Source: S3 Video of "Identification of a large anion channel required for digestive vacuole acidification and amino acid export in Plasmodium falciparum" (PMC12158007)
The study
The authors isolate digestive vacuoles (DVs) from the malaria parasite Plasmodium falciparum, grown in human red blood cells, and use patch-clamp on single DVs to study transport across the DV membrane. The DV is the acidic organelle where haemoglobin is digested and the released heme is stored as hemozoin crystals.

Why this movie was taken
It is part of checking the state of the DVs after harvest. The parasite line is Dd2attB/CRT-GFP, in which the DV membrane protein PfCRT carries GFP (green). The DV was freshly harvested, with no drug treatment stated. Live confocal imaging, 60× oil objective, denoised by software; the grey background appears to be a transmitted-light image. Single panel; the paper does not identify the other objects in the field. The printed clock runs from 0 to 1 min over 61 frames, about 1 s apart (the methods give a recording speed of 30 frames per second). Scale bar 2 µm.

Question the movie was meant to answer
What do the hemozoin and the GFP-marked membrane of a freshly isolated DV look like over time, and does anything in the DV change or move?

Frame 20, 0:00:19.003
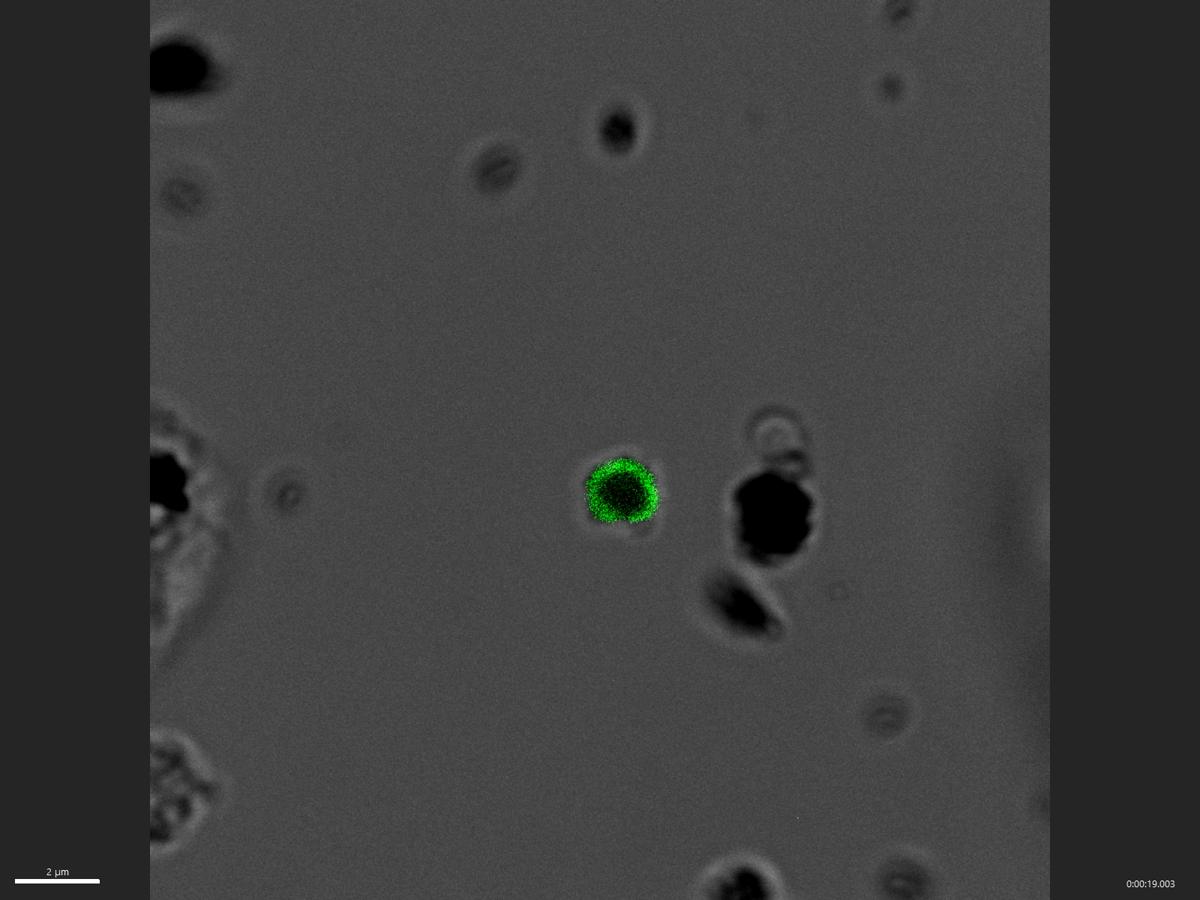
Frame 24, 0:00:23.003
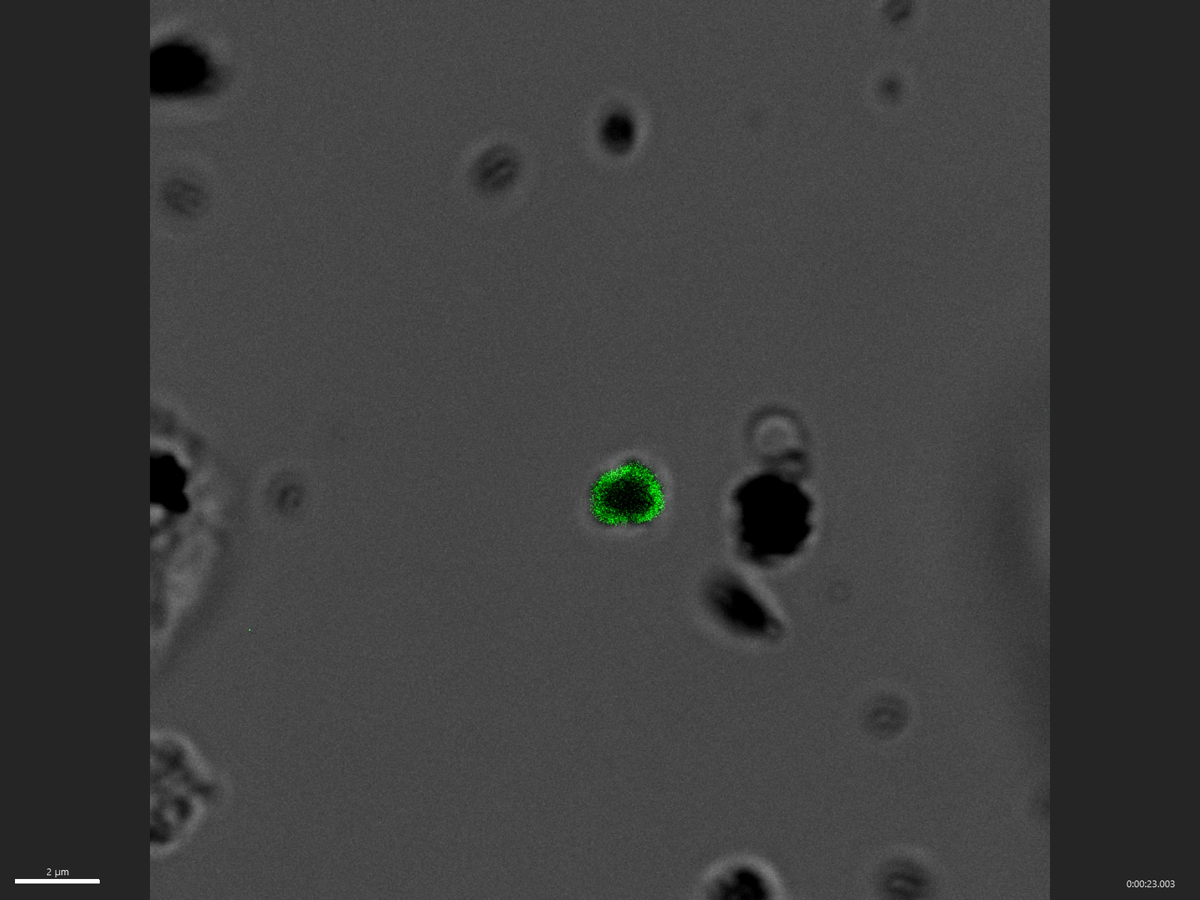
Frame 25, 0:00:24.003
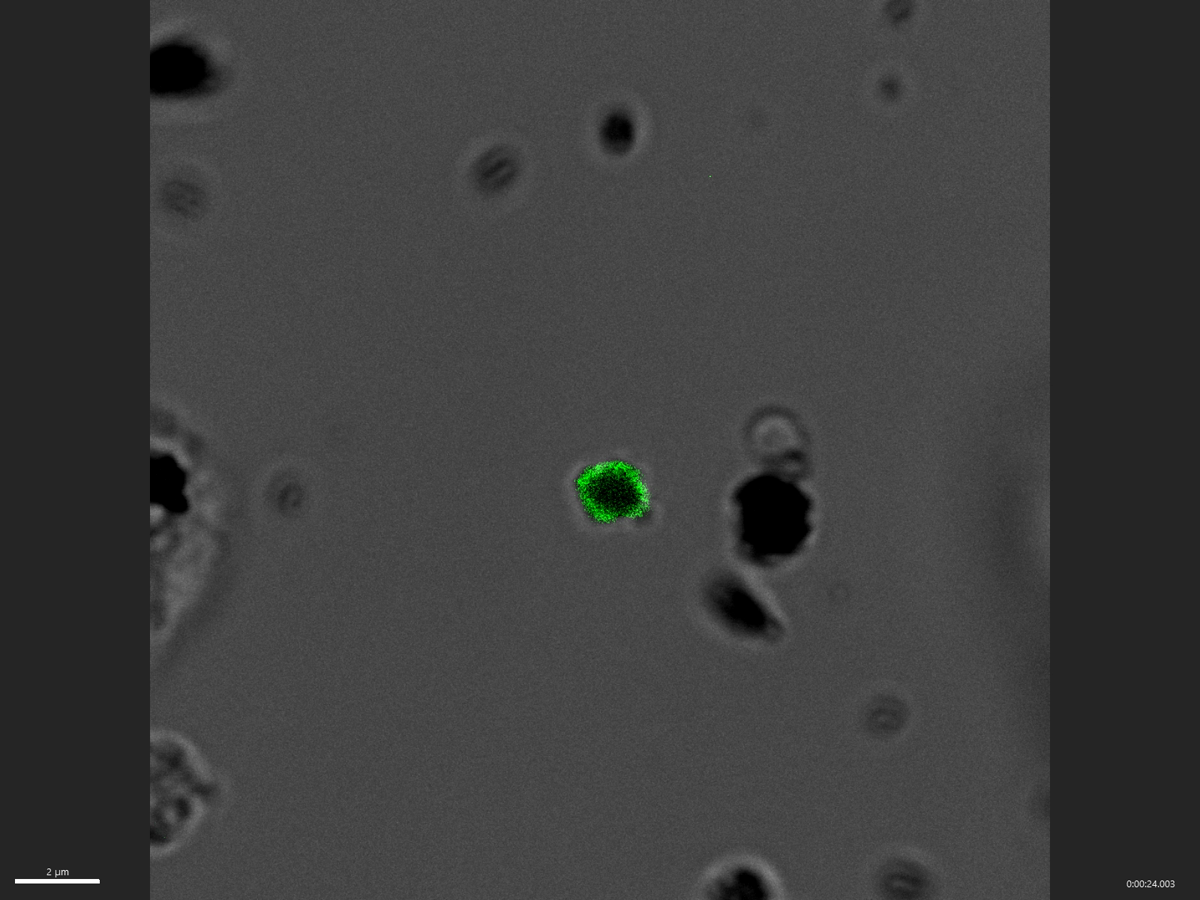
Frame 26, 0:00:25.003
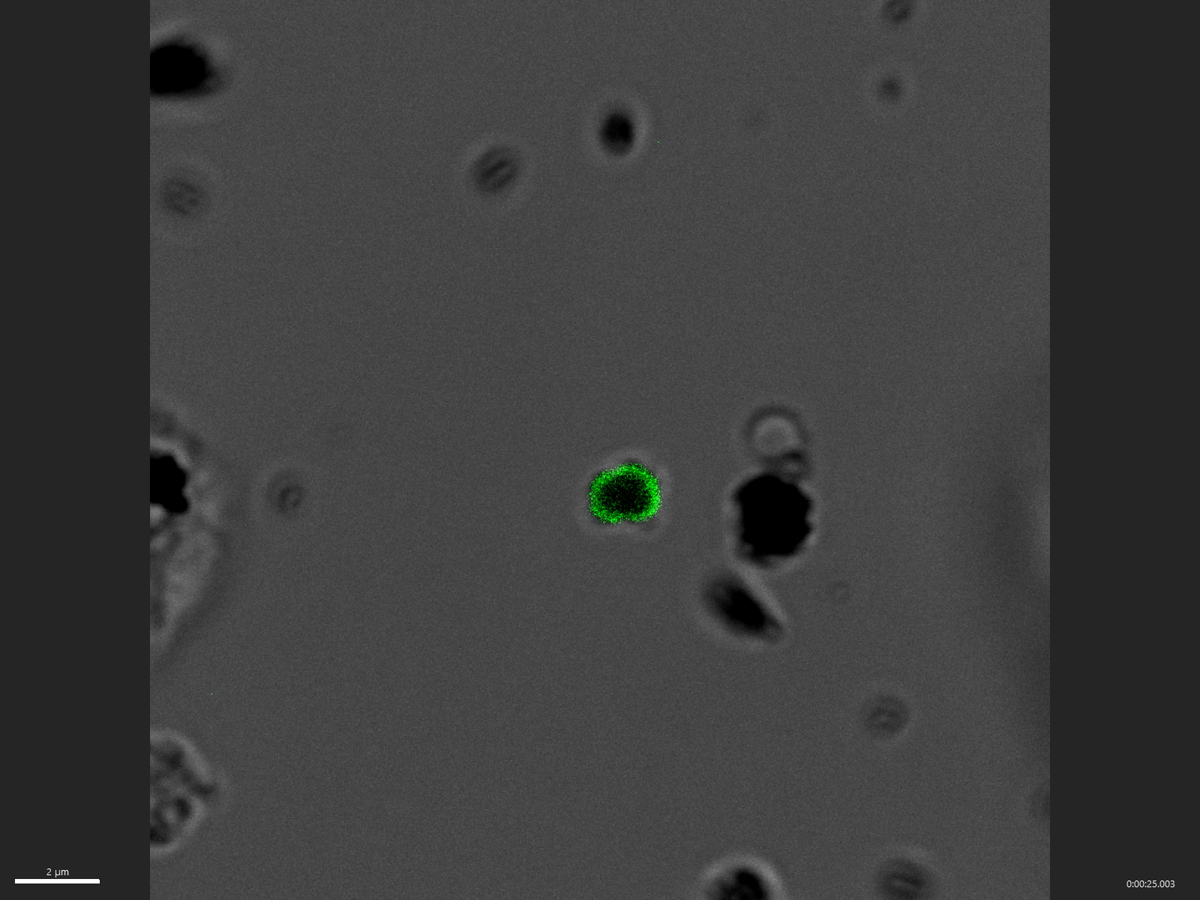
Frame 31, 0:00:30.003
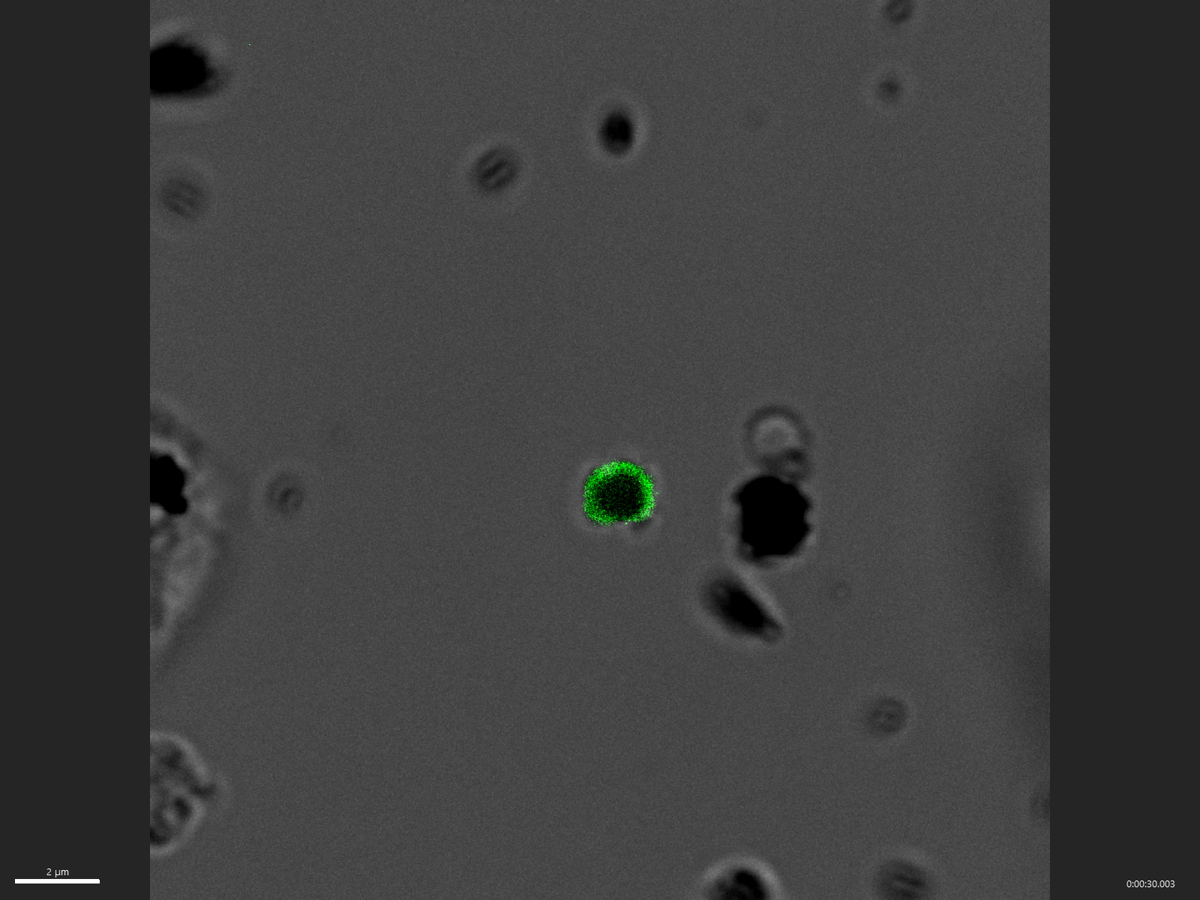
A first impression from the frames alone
The DV may swing on a single hinge at its lower rim, close to the PfCRT-poor notch. Seen: swings toward the large dark neighbour come with the bump and notch turning away from it, and outward swings reverse this. Steps of about 0.3-0.35 µm pair with turns of roughly 15-20°. By eye, the bump hardly moves along the swing axis while the DV centre shifts several tenths of a micrometre; it moves mainly across that axis. Inference: dividing step by turn puts the point that stays still about 0.9-1.3 µm from the DV centre, at or just outside the lower rim. Earlier notes proposed an off-centre attachment but did not locate it. The notch may therefore mark where the DV is held, for example a membrane strand or parasite remnant pulling a fold. That would explain a lasting gap in PfCRT-GFP that opens and closes with the swing without rupture.

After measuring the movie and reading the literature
Isolated malaria vacuole rocks, moving least below
In one movie, one digestive vacuole taken out of a malaria parasite rocks back and forth as a whole, turning as it slides and moving least at its lower and lower-left edge; this fits a loose off-centre hold, but it also seems to tip out of the image plane, and neither a single hinge nor any link to the gap in its membrane label is shown.

This concerns one vacuole in one movie. What would settle its cause (z-stack, membrane dye, faster frames, further free fresh vacuoles) is not available, and the one test of the notch idea came out against it.

What is seen: the isolated digestive vacuole does not sit still. Its dark hemozoin-filled body and PfCRT-GFP rim rock together by up to 0.37 µm between frames, while most neighbours move about 0.01 µm. When it slides toward its large dark neighbour it turns clockwise, carrying the bump away, and reverses on the way back. This sign holds in 13 of 13 large steps in both channels and in 75-78% of all 60. The lower rim is quieter than the upper in 11-12 of 13 large steps, though only 40-41 of 60 overall; the pattern repeats in both halves, and synthetic translation shows none of it.

What fails is the sharper claim. The best fixed pivot, 1.0-1.35 µm below and about 0.4 µm left of centre, lies in roughly the direction and distance the reader guessed, but outside the rim and on the side of the notch away from the bump. It leaves about half the variance (46-62% by half), where a true hinge would leave 1-2%. No rim patch is stationary, and the bump follows the swing at 0.6 of the vacuole's excursion. Frames 24-26 turn by 8-12°, not 15-20°.

Part of the missing half looks like tipping out of the image plane: the bump fades as the vacuole moves right, even after the in-plane turn is removed (r -0.59), in both halves, and apparent width changes. A contact beneath would serve as well as one at the edge. The notch persists in 61 of 61 frames but is unrelated to swing or turn, and no strand is visible.

What is inferred: motion is already confined at one second, far below free diffusion for this size (estimate), so a loosely held particle rocking thermally is the economical reading. Tethered condensates show a similar small residual rotation; all that is new is the case. The source paper cites the movie only for hemozoin movement.

A modest caution: in this movie, whole-body rocking could be mistaken for hemozoin tumbling. The aged vacuole in S4 is still, but so is every measured neighbour there, so a pair of vacuoles cannot say whether rocking tracks freshness.

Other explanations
(a) Reader's single in-plane hinge at the lower rim, notch marking the tether. For: direction and rough distance of the fitted point, repeated in both halves. Against: 46-62% of variance left versus 1-2%; bottom rim moves about 0.7 of the DV; point on the far side of the notch from the bump; notch depth unrelated to swing; no strand. About 10%.
(b) Contact directly beneath, rolling and tipping, with the in-plane turn largely a projection of 3D rotation. For: bump fading and width change. Against: duy/dx and -dux/dy agree (r 0.62-0.76), so some true in-plane turn. Not separable from the best explanation without z; it is the main reason the lower-rim location is not certain. About 12%.
(c) Active shaking by hemozoin tumbling or metabolism. For: the one aged DV in S4 is still. Against: that DV may be stuck, and every measured neighbour in S4 is still too; hemozoin and GFP share one path (r 0.99), although both follow the same outline. About 8%.
(d) Stage drift, vibration or fit bias. Against: neighbours at 0.01 µm; synthetic errors 0.05-0.11°. Under 2%.
(e) Scan distortion of a moving object. May add noise to turns; should not by itself correlate with position (inference). About 3%.

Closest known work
PMC12262706 (opened), nearest: protein condensates show whole-body translational and rotational Brownian motion, and surface tethering cuts maximum rotation from about 73° to about 6°. Same: a held body keeps a small residual rocking that can mislead readings of internal motion. Different: condensates, no pivot located. PMC6187709 (opened): tethered particle motion, a bead on one polymer with confined Brownian motion; DNA tether, no organelle. PMC12158007 (source, passages): same movie, hemozoin movement only. PMC3374814 (opened): PfCRT-GFP in intact parasites, with PfCRT-labelled compartments beside the vacuole; no isolated DV motion. PMC10974218 (opened): DV review, no match on motion. What is left as new: only the description of this kind of held-particle rocking in one isolated DV.

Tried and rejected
Stage drift (neighbours about 0.01 µm). Fit bias (synthetic hinge and no-hinge cases recovered; pure translation gives uniform patch slopes). Notch opening and closing with swing (none). Visible strand (none). A one-half-only effect (both halves agree). Coupling in small objects in a check came from off-centre windows; most vanished after centring. Five searches on hemozoin or DV motion returned no title or opening about whole-DV rocking.

